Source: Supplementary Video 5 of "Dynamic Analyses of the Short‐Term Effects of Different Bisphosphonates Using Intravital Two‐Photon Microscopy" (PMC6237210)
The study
The authors image the skull bone of living, anaesthetised mice by two-photon microscopy to examine what three nitrogen-containing bisphosphonates (risedronate, alendronate, minodronate) do to mature, bone-resorbing osteoclasts in the first day after a single intravenous injection.

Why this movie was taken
It is the minodronate member of a set that also has untreated, risedronate and alendronate movies. The mouse is an 8-week-old female a3-GFP knock-in, given daily RANKL injections from 2 days before imaging to create osteoporotic conditions, and filmed 12 h after minodronate (20 µg/kg). Green is GFP fused to the a3 subunit of the V-type proton pump; it marks mature osteoclasts and shows where the pumps lie within them. Bone is not shown in a separate colour. Single panel; the printed clock runs from 0:00:00 to 0:20:00 (20 min); playback 300×. Scale bar 50 µm.

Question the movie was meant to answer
How do the shape and movement of mature osteoclasts, and the distribution of their proton pumps, behave over 20 min at 12 h after minodronate?

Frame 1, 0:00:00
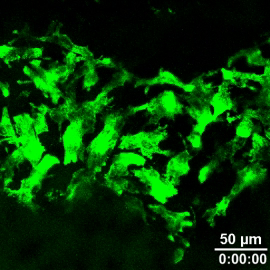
Mature osteoclasts crowd a band of the marrow space against the skull bone, a dense population consistent with the RANKL injections, which drive precursors to fuse and mature. Each is a large, multinucleate cell that resorbs bone by sealing onto it and delivering a3-containing proton pumps by vesicle to a ruffled border, where the acid they secrete dissolves mineral. In earlier intravital work, osteoclasts switched between a fairly static resorbing state, with pumps concentrated at the bone surface, and a more motile non-resorbing state, with pumps spread through the cytoplasm.

Minodronate, released from bone and taken up by osteoclasts, blocks farnesyl pyrophosphate synthase. That starves Rho, Rac and Rab GTPases of the lipid anchors they need to organise actin and pump traffic. The movie asks whether shape, movement and pump placement show this 12 h after dosing.

At the start, the cells are still spread, many elongated or branched, with ragged processes reaching toward neighbours; few look rounded or fragmented. The a3-GFP fills broad cell bodies, some saturated enough to hide internal detail, and thins to a patchy, granular signal in the extensions. With bone unlabelled, I cannot tell which bright regions face it, and one frame cannot reveal motility.

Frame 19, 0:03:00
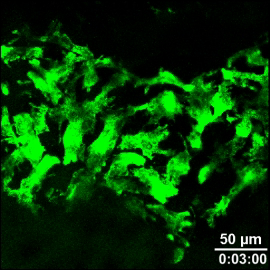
The osteoclasts largely hold their shape and position over these three minutes. Bodies, branches and contacts between neighbours stay recognisable, and no cell visibly crawls, rounds up or breaks apart. The clearest change is in the left-hand group, where one of two neighbouring arms that form a V, the oval one, draws its blunt tip back by about 6 µm, roughly 2 µm/min, and a faint patch beside it dims. Surrounding cells stay in place to within a fraction of a micrometre, so tissue drift is not the cause. Actomyosin retraction is probable, although the tip could be tilting out of focus. A broad elongated cell left of centre also pulls in one flank by about 2 µm.

The a3-bearing pumps stay broadly where they were, with bright cell bodies and granular extensions, though saturation could hide vesicle movement inside the brightest cells. Stillness of most of the population fits either stable attachment and resorption or actin dynamics already slowed by poorly prenylated Rho and Rac. Without the bone surface or the untreated movie alongside, stillness alone cannot separate the two, and three minutes is short for a large osteoclast to relocate.

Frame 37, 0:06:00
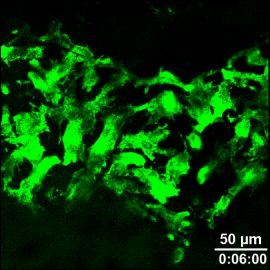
The osteoclasts remain anchored as a population, but a few remodel locally. The clearest case is the branched cell right of centre: the connection to its lower lobe thins and fades until, by six minutes, that lobe looks rounder and almost detached, while nearby cells barely move. This probably reflects retraction of a cytoplasmic bridge by actomyosin. Two overlapping cells drawing apart, or a bridge leaving the focal plane, would look similar, so I would not call it fission or death.

In the left-hand group, one branched cell's lower body changes from nearly uniform to dimmer and granular, and the gap between two neighbours partly fills. Its a3-bearing pumps may be redistributing among vesicles, although a change in depth could also alter the signal. Elsewhere, pump placement is largely unchanged. Some edge dynamics therefore seem to persist 12 h after minodronate, which argues against complete arrest but does not show whether the drug has slowed them.

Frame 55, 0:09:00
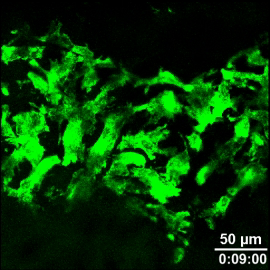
The osteoclasts still hold their ground while their extensions remodel. The clearest case is the elongated cell at the lower right. Two rounded swellings along its process, whose centres exclude a3-GFP and were already discernible at six minutes, stand out more clearly as the stretch between them thins, most at about eight minutes. Farther out, a branch's link to the process fades until the branch looks nearly separate. The dark centres could be nuclei or vacuoles, and the thinning could be uneven retraction. A small focal shift through a curved process could look similar, so I would not read this as apoptosis or as specific to minodronate.

The lobe right of centre becomes more angular and stays close to its parent cell, with the link as thin as before; without any drift apart, the case for detachment is weaker. In that parent, a slit-like a3-free gap has been closing steadily since the start and is now about a third of its original area, probably as cytoplasm spreads into it. In the left-hand group, the junction between the two arms of the V-shaped pair brightens, probably through closer overlap or local pump accumulation. Most cells otherwise keep bright bodies and granular extensions, with no population-wide redistribution of pumps.

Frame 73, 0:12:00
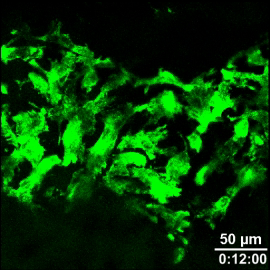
The osteoclasts stay in place as a population, and the lower-right process now both consolidates and explores. The narrow stretch between its two swellings fills in, so cytoplasm has probably flowed back into it. The swellings keep their a3-free centres, as nuclei or stable vacuoles would. The outer branch still hangs by a thin link, so it has neither rejoined firmly nor come away. Beside it, a ragged extension pushes out about 6 µm toward the lower central cell in these three minutes. Growth of this kind needs working actin assembly and argues against a dying, fragmenting process.

In the left-hand group, a fine a3-bearing strand along the branched cell, faint earlier, shows more sharply at the border of a small pump-poor window. This could be local movement of pump-carrying vesicles or a small depth change. The lobe right of centre develops a short pointed tail facing away from its parent, and the link between them stays thin. Elsewhere, bright bodies and granular extensions persist, so the activity remains at cell edges, without net migration or population-wide pump redistribution.

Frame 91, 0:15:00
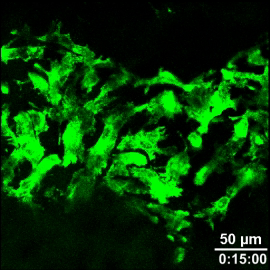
The osteoclasts keep their places while arms shorten and cell margins reshape. In the left-hand group, the branched cell's narrow arm, steady until thirteen minutes, starts to draw in, and its tip moves about 5 µm toward the body by fifteen. This is not the oval arm that shortened in the first three minutes; that arm now barely moves, so tissue drift is unlikely and actomyosin retraction is the probable cause. The fine a3-bearing strand on the cell's other side softens a little but remains.

Below it, a dark cleft opens in the broad bright mass in the last minute, along the line where a gap between two neighbours had filled by six minutes. This is probably a boundary between two cells that pressed together or overlapped and now part again, rather than one cell dividing, though a depth change could contribute.

The lobe right of centre withdraws its tail, rounds up, and its link to the parent brightens slightly. In the lower-right process the stretch between the two swellings keeps thickening, and the new extension gains a pump-rich, blunt tip. Pump distribution otherwise changes little, so minodronate has not abolished edge motility.

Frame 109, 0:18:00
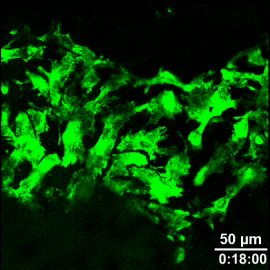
The osteoclasts stay at their sites while contacts open and close between lobes. Right of centre, the lobe that looked nearly detached is rejoined to its parent: over the three minutes the narrow neck thickens into a smooth, a3-bearing bridge, while the lobe shifts only slightly toward it. My earlier suspicion of detachment now looks wrong. Cytoplasm has probably flowed back into a persistent bridge, though renewed overlap or a depth change could contribute. Across the dark space, a neighbouring cell begins to pull in a slender spur, whose tip retreats by about 5 µm.

In the left-hand group, the branched cell's narrow arm shortens by about another 5 µm, near 2 µm/min, while the neighbouring oval arm narrows to a pointed tip that reaches slightly outward. Opposite changes in adjacent arms argue for local actin remodelling over drift. Below, the dark cleft deepens along its whole length, so it was not momentary; two neighbouring cells or lobes are probably parting along their old boundary.

The lower-right process stays continuous, with its swellings and their a3-free centres intact and its extension still pump-rich at the tip. Pumps show no population-wide relocation, so these osteoclasts remain pliable but stationary 12 h after minodronate.

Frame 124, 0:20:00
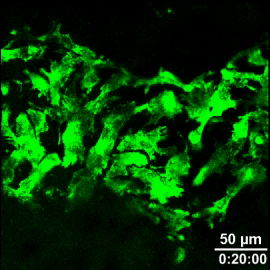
The osteoclasts end the movie as they began: spread, branched and mostly stationary, with activity confined to their edges and interiors. In the left-hand group, the oval arm's pointed tip thins and dims to a fine process as its bright part pulls back, so the tapering seen at eighteen minutes was probably the start of a withdrawal; the branched cell's narrow arm shortens by about 3 µm more. The cleft below widens at its outer end and now cuts through to the cell margin, which supports two neighbouring cells or lobes parting along an old boundary.

Right of centre, the bridge to the lobe holds, and the parent's a3-free gap, shrinking since the start, persists as a small hole. The neighbour's slender spur retreats by about 4 µm more. The lower-right process keeps its swellings with a3-free centres, as nuclei or stable vacuoles would, and its extension now almost reaches the lower central cell.

Over twenty minutes, no cell visibly migrates or dies, and the pumps show no population-wide redistribution. At 12 h after minodronate, cells still keep spread shapes and remodel their edges, but slower motility or impaired acid secretion cannot be judged from this movie alone.

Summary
RANKL-driven mature osteoclasts crowd the marrow space along skull bone. They resorb by sealing onto mineral and delivering a3-containing proton pumps to a ruffled border. Minodronate is known to limit prenylation of the small GTPases that organise actin and vesicle traffic. From 0:00 to 20:00 the population stayed spread, branched and in place, while edges changed over minutes. In the left-hand group, an oval arm drew back about 6 µm by 3:00, and its neighbour's narrow arm withdrew about 14 µm between 13:00 and 20:00. A gap between two neighbours filled by 6:00, reopened along the same line at 15:00 and widened to 20:00, so it is probably a cell boundary. Right of centre, a lobe was nearly detached from 6:00 to 13:00 and bridged to its parent again by 18:00, while an a3-free gap in the parent shrank to about a sixth of its area. The lower-right process kept two swellings with a3-free centres, thinned between them at 8:00 and thickened again. The a3 signal kept its pattern of bright bodies and granular extensions.

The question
The movie answers this partly. At 12 h after minodronate, osteoclasts keep spread, irregular shapes and do not relocate (0:00 against 20:00). They still retract, extend and reconnect processes, at up to about 2 µm/min, so motility is not abolished. Pumps stay spread through bodies and processes. Saturation hides detail in the brightest cells, and unlabelled bone prevents me from telling whether pumps lie at resorbing surfaces. In the companion movies, the cell area changed in 10 min is about 24% of the starting area here, against about 35% untreated, 30% after risedronate and 29% after alendronate. The difference from untreated narrows when cell outline length is allowed for, local values overlap, and there is one field per condition, so slowing by minodronate is possible but not shown. Low motility would not by itself mean impairment, because resorbing osteoclasts are the static ones (PMC5775424). The companion acid-probe movie, in other mice, shows almost no acid signal over osteoclasts after minodronate but clear signal in the untreated panel. With the usual caution about display settings, acid secretion may therefore fall while shape and edge movement persist.

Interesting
First, the lower-right process sends an extension toward the lower central cell. It lengthens from about 9:00, ends roughly 10 µm further out by 20:00, and gains a pump-rich tip. It could be exploratory or precede contact or fusion. I am fairly sure of the growth, not its purpose. Longer z-stacks with two-colour mosaic osteoclasts, which have revealed fusion and fission in RANKL-treated mice (PMC7938889), would test for cytoplasmic mixing.

Second, an elongated cell just below and right of centre advances its bright tip steadily by about 5 µm, as a dim trailing body becomes clearer. It may be crawling with pumps concentrated in its leading end, or tilting into focus. I am moderately confident. Volumetric tracking with labelled bone and a membrane marker would distinguish these.

Third, of the small a3-bearing bodies below the lower central cell, one moves about 9 µm, mostly after 10:00, ending about 6 µm closer to a still neighbour. A faint tether links it to the cell in the earlier frames, so it is probably the end of a process being reeled in, rather than a free daughter cell or fragment. Confidence is moderate. Nuclear, membrane and apoptosis labels, compared with untreated mice, would help.

